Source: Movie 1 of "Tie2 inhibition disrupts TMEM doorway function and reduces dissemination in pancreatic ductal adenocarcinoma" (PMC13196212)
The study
The authors image pancreatic ductal adenocarcinoma in living mice through a stabilized pancreatic window, to study how tumour cells, macrophages and blood vessels behave.

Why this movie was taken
It is part of the first intravital time-lapse imaging of primary tumours. The mouse is probably KPCY (KrasG12D/p53fl/+/Pdx1-Cre/RosaYFP), which forms pancreatic tumours spontaneously and was used at 16-20 weeks. Green is YFP, marking pancreas-derived tumour tissue. Red is 155 kDa TRITC-dextran injected into the blood, marking serum and the vessels that carry it. Macrophages are not labelled in this model. Multiphoton microscopy, 960 nm excitation, 25x objective; single panel. The file has 150 frames but only about 10 distinct images. No clock or scale bar is visible in the two frames supplied, and the time between images is not known.

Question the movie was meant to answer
How is the red blood dye distributed in and around the tumour vessels, and does this change over time?

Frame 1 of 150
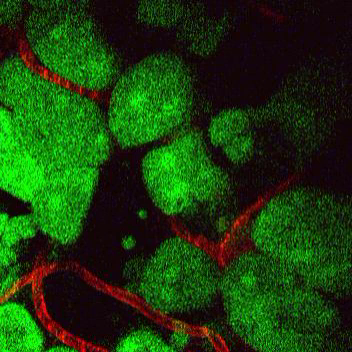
This is living pancreatic tumour tissue, in which capillaries carry blood between compact nests of pancreas-derived epithelium. YFP marks that lineage, so the rounded, lobule-like masses are probably multicellular nests, although YFP alone cannot separate malignant cells from recombined, non-malignant acini. Two small, isolated YFP bodies in a gap may be single cells, fragments or the tips of deeper nests. The dark spaces are not necessarily empty: fibroblasts, matrix and macrophages would be unlabelled here.

Endothelium normally holds back a molecule as large as 155 kDa dextran, so the dye traces plasma while it stays in the vessel and reports leakage if it spreads into tissue. In breast tumours, macrophages touching both tumour cells and endothelium can open vessels locally and briefly; the movie can test for dye escape, but not for that cause.

At this moment most dextran is confined to narrow, branching vessels that follow the nest borders, and most of the surrounding stroma stays dark, so the barrier looks largely intact. Dark bands across the upper vessel probably come from blood cells displacing plasma. The exception is a faint wedge of dextran where two vessel limbs meet between nests: it could be leaked plasma or a vessel partly out of the focal plane, and one frame cannot decide.

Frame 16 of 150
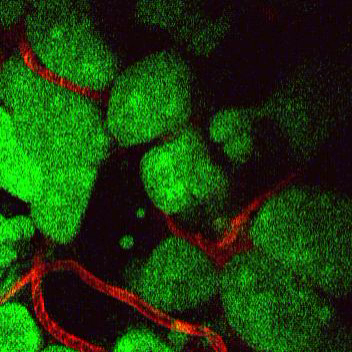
Plasma has redistributed inside the vessels, while the endothelium still holds the dextran in. The main lower capillary carries more dextran than at frame 1, and its far end has lost most of its dark core, as expected if a plasma-rich stretch has replaced packed red cells there. The upper-left vessel is also brighter.

Outside the lumen, the dextran has hardly moved. The faint wedge where the two vessel limbs meet has the same strength as before, and the clefts between neighbouring nests differ from the first image by no more than small fluctuations. The wedge is therefore a standing feature so far: a small pool of plasma, or a vessel partly out of focus. The distant vessel segment near the top has faded, probably through a small change in depth.

The wide gap holding the two isolated YFP bodies stays free of dextran, and the vessels beside it keep sharp edges. Those bodies and the nests keep their relative positions apart from a small shared shift, so neither shows clear migration.

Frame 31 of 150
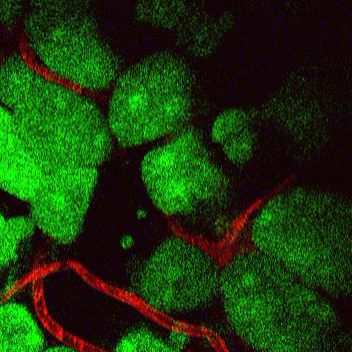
Blood keeps flowing or shifting inside the capillaries here, while the dextran outside them does not accumulate. The limb that arches over the meeting point of the two lower capillaries, dim at frame 16, now carries a stronger, nearly continuous plasma signal, broken by a short dark gap at its bend. Passing blood cells that displace plasma could redistribute the dye this way, although a slight change in focal depth could also bring more of the lumen into view.

The weak dextran just above that meeting point is essentially unchanged, and it lies in line with the side capillary, so it is probably a stretch of vessel at another depth rather than leaked plasma. Between the right-hand nests, the faint wedge persists at the same strength, so it could be a small, stable pool of escaped plasma or an out-of-focus vessel. The wide stromal gap stays dark. Its two YFP bodies stay in place, with no sign of migration.

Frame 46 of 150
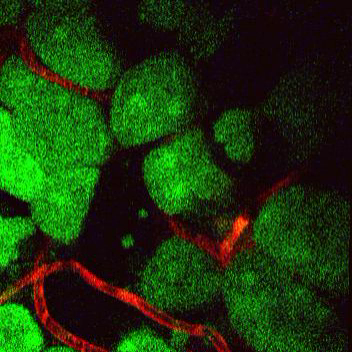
Plasma is redistributing inside the capillary at the right-hand junction rather than spreading from it. The limb climbing between the nests now holds a short, intensely dextran-filled stretch that ends bluntly at a dark gap, where plasma was nearly continuous at frame 31; dim plasma resumes beyond, along the right nest. A plasma-rich stretch next to packed red cells, or a transient cell plug, could produce this. The vessel tilting through the focal plane could too, so stalled flow is not established.

The bright dextran keeps a vessel's shape, and the neighbouring wedge stays as faint as in the earlier images, so the extra dye in the lumen is not being lost to the stroma. In the side capillary, and in the far part of the main lower one, brighter margins flank a darker core, as expected when red cells travel centrally within a plasma sleeve; the middle of the main capillary is filled more evenly. The wide stromal gap remains dark.

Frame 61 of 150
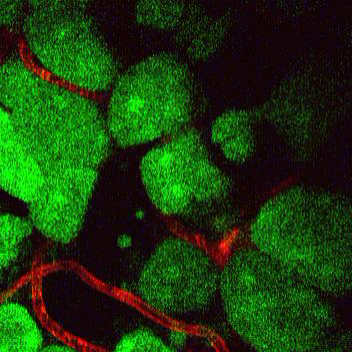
Plasma in the right-hand junction has redistributed again, with no leak. The intensely dextran-filled stretch of the climbing limb is now shorter and thinner, and the opposite limb shows slanted streaks separated by dark gaps, as passing blood cells would produce. This weakens the case for a lasting cell plug there. The wedge beside the junction has faded to its lowest level so far, so the stroma between these nests holds almost no dextran at this point. If it was a pool of plasma it has drained; if it was an out-of-focus vessel it has emptied or left the plane.

Some depth change is likely: the central nest and the small nest to its right both show clearer clefts between lobes, and the vessel segment beyond the junction has faded. Separate nests are unlikely to remodel together, so the clefts probably expose existing multicellular architecture. The change is slight, because nest outlines match those of the previous image closely. The lower capillaries keep sharp edges, and the wide stromal gap stays dark, consistent with endothelium still retaining most dextran.

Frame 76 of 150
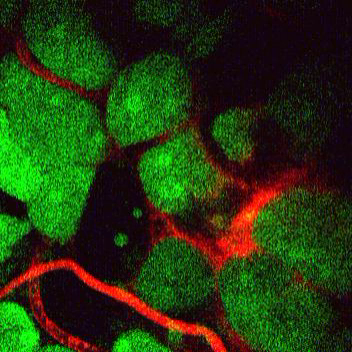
The endothelium near the right-hand junction has probably lost its barrier locally, letting plasma escape into the stroma. Intense dextran now fills the broad space between the nests, including the wedge that was almost empty at frame 61, and weaker dextran spreads away from it along the borders of the central nest, between that nest and the one above, into the cleft between the two lower nests and as a fine network at the edge of the wide gap. These are the paths that plasma could follow through loose matrix. About a fifth of the tissue around the junction has become dextran-positive where no vessel showed before. The nests keep the same outlines as in the previous image, so a focus change explains this poorly. Similar brief openings followed by rapid clearance were reported in this mouse model, in 2 of 6 tumour-bearing animals and in none of 5 without tumours (PMC9198798).

The main lower capillary is now almost uniformly filled and about twice as bright, probably because fewer red cells are displacing plasma. The side capillary that meets it is unchanged, with its dark gaps, and the upper-left vessel is dimmer, which argues against a general dye increase. The wide gap stays dark despite dextran along its edge, so something may limit entry. A macrophage-linked opening is possible but untested here.

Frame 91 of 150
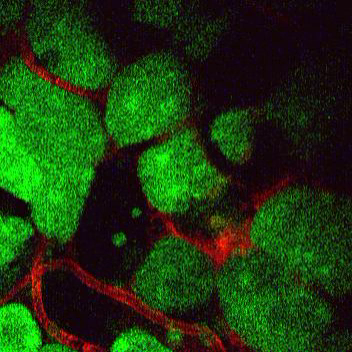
The dextran pulse at the right-hand junction is subsiding, as expected if a brief endothelial opening has closed and the escaped plasma is dispersing. The dextran-positive area outside the vessels has shrunk to about a fifth of its frame 76 extent, and the broad, intense band along the right nest is a thin, dim streak. Clearance is uneven. The clefts between the two lower nests and on the right side of the central nest are nearly back to their earlier level, while a soft-edged patch at the junction's base, the fine network at the edge of the wide gap and the notch between the upper nests still hold clear residue. Residue outside vessel-shaped paths fits leaked plasma rather than plasma in a lumen, but neither resealing nor the clearance route is directly visible.

The main lower capillary has dimmed to slightly below its frame 61 level and regained a dark core along part of its length, probably as red cells returned. The side capillary dimmed only a little and the upper-left vessel did not, so the blood has not simply lost its dye. The nests again match the previous image closely, although a new dark pocket in the upper-left nest suggests some depth change. The wide gap stays dark, so the escape remained local.

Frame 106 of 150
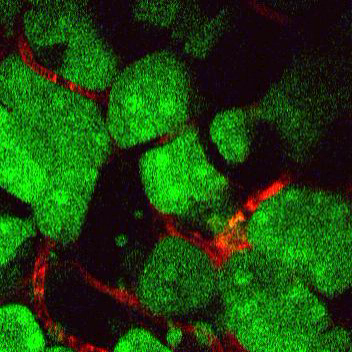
Plasma has returned to the climbing limb of the right-hand junction, and this time it stays inside a vessel-shaped path. Dextran fills sharp-edged segments along the right nest, separated by dark gaps where blood cells probably exclude plasma. A lumen this full, with clean edges, is what a capillary that again holds dextran should look like, and it contrasts with the diffuse spread at frame 76.

The escaped plasma is still clearing. Dextran outside the earlier vessel outlines covers about a tenth of its frame 76 area; the network at the edge of the wide gap is fainter but still visible, and an irregular patch remains at the junction's base. Part of that patch overlaps YFP signal, most simply because vessel and epithelium share the optical section's depth; dextran uptake by cells is possible but untested.

The tissue has shifted in depth more than in any earlier step, so some of the decline may be optical: the right nests are brighter, the upper-left nest's dark pocket has enlarged and the distant upper vessel has reappeared. The main lower capillary's arch has nearly vanished while the side capillary runs on past the point where they met, so the two may cross at different depths rather than branch. The wide gap remains dark.

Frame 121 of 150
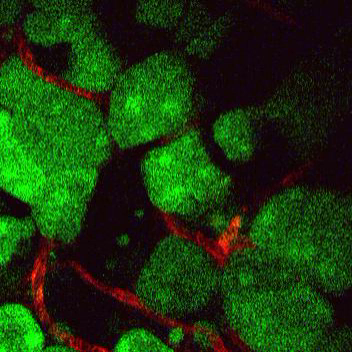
Plasma has again drained from, or been displaced within, the climbing limb at the right-hand junction, and little dextran stain is left along its path. The intense segments beside the right nest are gone; only a short stub at the base and a faint stretch farther along the same course remain. A file of red cells could exclude plasma there, but the right nest has also dimmed and softened, so the limb may have left the focal plane.

The stroma is now nearly clear. The clefts between the nests and the wedge are back to about their early levels, the network at the edge of the wide gap is almost gone, and dextran beyond the earlier vessel outlines is only a few percent of its frame 76 area. The patch at the junction's base has resolved into three narrow limbs with dark tissue between them, so what remains there is mostly vessel-shaped. The YFP overlap follows the stub, making uptake by cells less likely.

The main lower capillary and the side capillary both carry somewhat more plasma than at frame 106, and the side one still runs on past their meeting point. The wide gap stays dark around its stationary YFP bodies, consistent with endothelium again retaining most dextran.

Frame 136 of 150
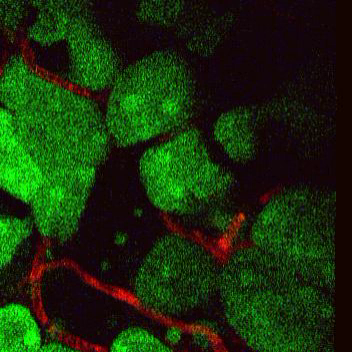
The tissue has returned to its early state, with dextran confined to vessels and no trace of the frame 76 spread. The wedge, the clefts and the edge of the wide gap are all at their starting levels, so the escaped plasma has been cleared or has diluted below detection, and no second escape is visible at this sampling.

Plasma again fills the arch of the main lower capillary, which was interrupted at frame 121, and the vessel is brightest beside the lower central nest. Blood cells moving out of the arch would let plasma fill it, but a small depth change could also bring it into focus. The arch and the side capillary again look joined, yet they may only overlap, since the side capillary ran on past the arch at frames 106 and 121; it has dimmed while the main one brightened. The distant upper vessel has vanished and a third small YFP body in the gap is clearer, which favours some contribution from depth.

At the right-hand junction, the dextran stub has narrowed, while a short plasma-filled segment is brighter against the right nest. The unlabelled stretch between them probably holds blood cells or lies out of focus. Neither piece spreads into the stroma, and the wide gap stays dark.

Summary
In this pancreatic tumour, capillaries run along the borders of YFP-positive epithelial nests and endothelium holds most of the dextran in the lumen. The file carries no time scale and holds ten distinct images, so I give frame numbers. From frames 1 to 61, plasma traced narrow vessels. Dark gaps and cores, probably blood cells, changed position, and a faint wedge at the right-hand junction stayed steady, then faded at frame 61.

At frame 76, intense dextran filled that junction and weaker dextran spread along nest borders and clefts, covering about a fifth of the surrounding tissue where no vessel showed before. That area fell to about a fifth of its peak at frame 91, a tenth at 106, a few percent at 121 and almost nothing at 136. Meanwhile the junction's climbing limb emptied and refilled inside a vessel-shaped path.

A brief, local escape of plasma is the best reading of frame 76. Nest outlines changed no more at that step than at earlier ones, so depth explains it poorly. The same mouse model shows transient vascular openings followed by rapid clearance, in 2 of 6 tumour-bearing animals and in none of 5 without tumours (PMC9198798). The nests did not visibly migrate.

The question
The movie answers it in large part. Dextran is mainly intravascular, and its distribution does change: compare frame 61, with confined plasma, frame 76, with broad dextran at the junction and around nests, and frame 136, with vessels alone. The rise occurred between two successive images and the decline took several, which fits a single transient leak rather than steady accumulation. The wide stromal gap stayed dark throughout.

Limits remain. The main lower capillary also became about twice as bright at frame 76, although the side capillary and the upper-left vessel did not, so plasma content changed in some lumens too. Depth shifted most at frame 106 and may have hastened the apparent clearance. The opening itself, its duration in minutes and the clearance route are not visible. With macrophages unlabelled, the movie cannot show what caused it.

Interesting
1. The wide gap excluded dextran even at frame 76, and a fine network at its edge kept dye through frames 91 and 106 after the clefts between the two lower nests had cleared. Dense matrix, a cell-filled region or too little time for diffusion could explain this. I am confident that it stayed dark, but not why. Collagen second-harmonic imaging, a lipid dye and smaller dextrans would separate these options.

2. Small YFP bodies stayed almost fixed in that gap. They could be resting tumour cells, dying fragments, YFP-containing debris inside macrophages or tips of deeper nests. Their identity is a guess. Z-stacks with nuclear, caspase and macrophage labels would test it.

3. Neighbouring capillaries filled differently: at frame 76 the main lower capillary lost its dark core while the side capillary kept its dark gaps. If they branch, uneven sharing of red cells and plasma, known at capillary bifurcations (PMC6750893), could explain it. But at frames 106 and 121 the side capillary ran on past the fading arch, so they may simply cross at different depths. A z-stack would decide, and fast line scans with labelled red cells would measure cell flux and reveal any stalls.

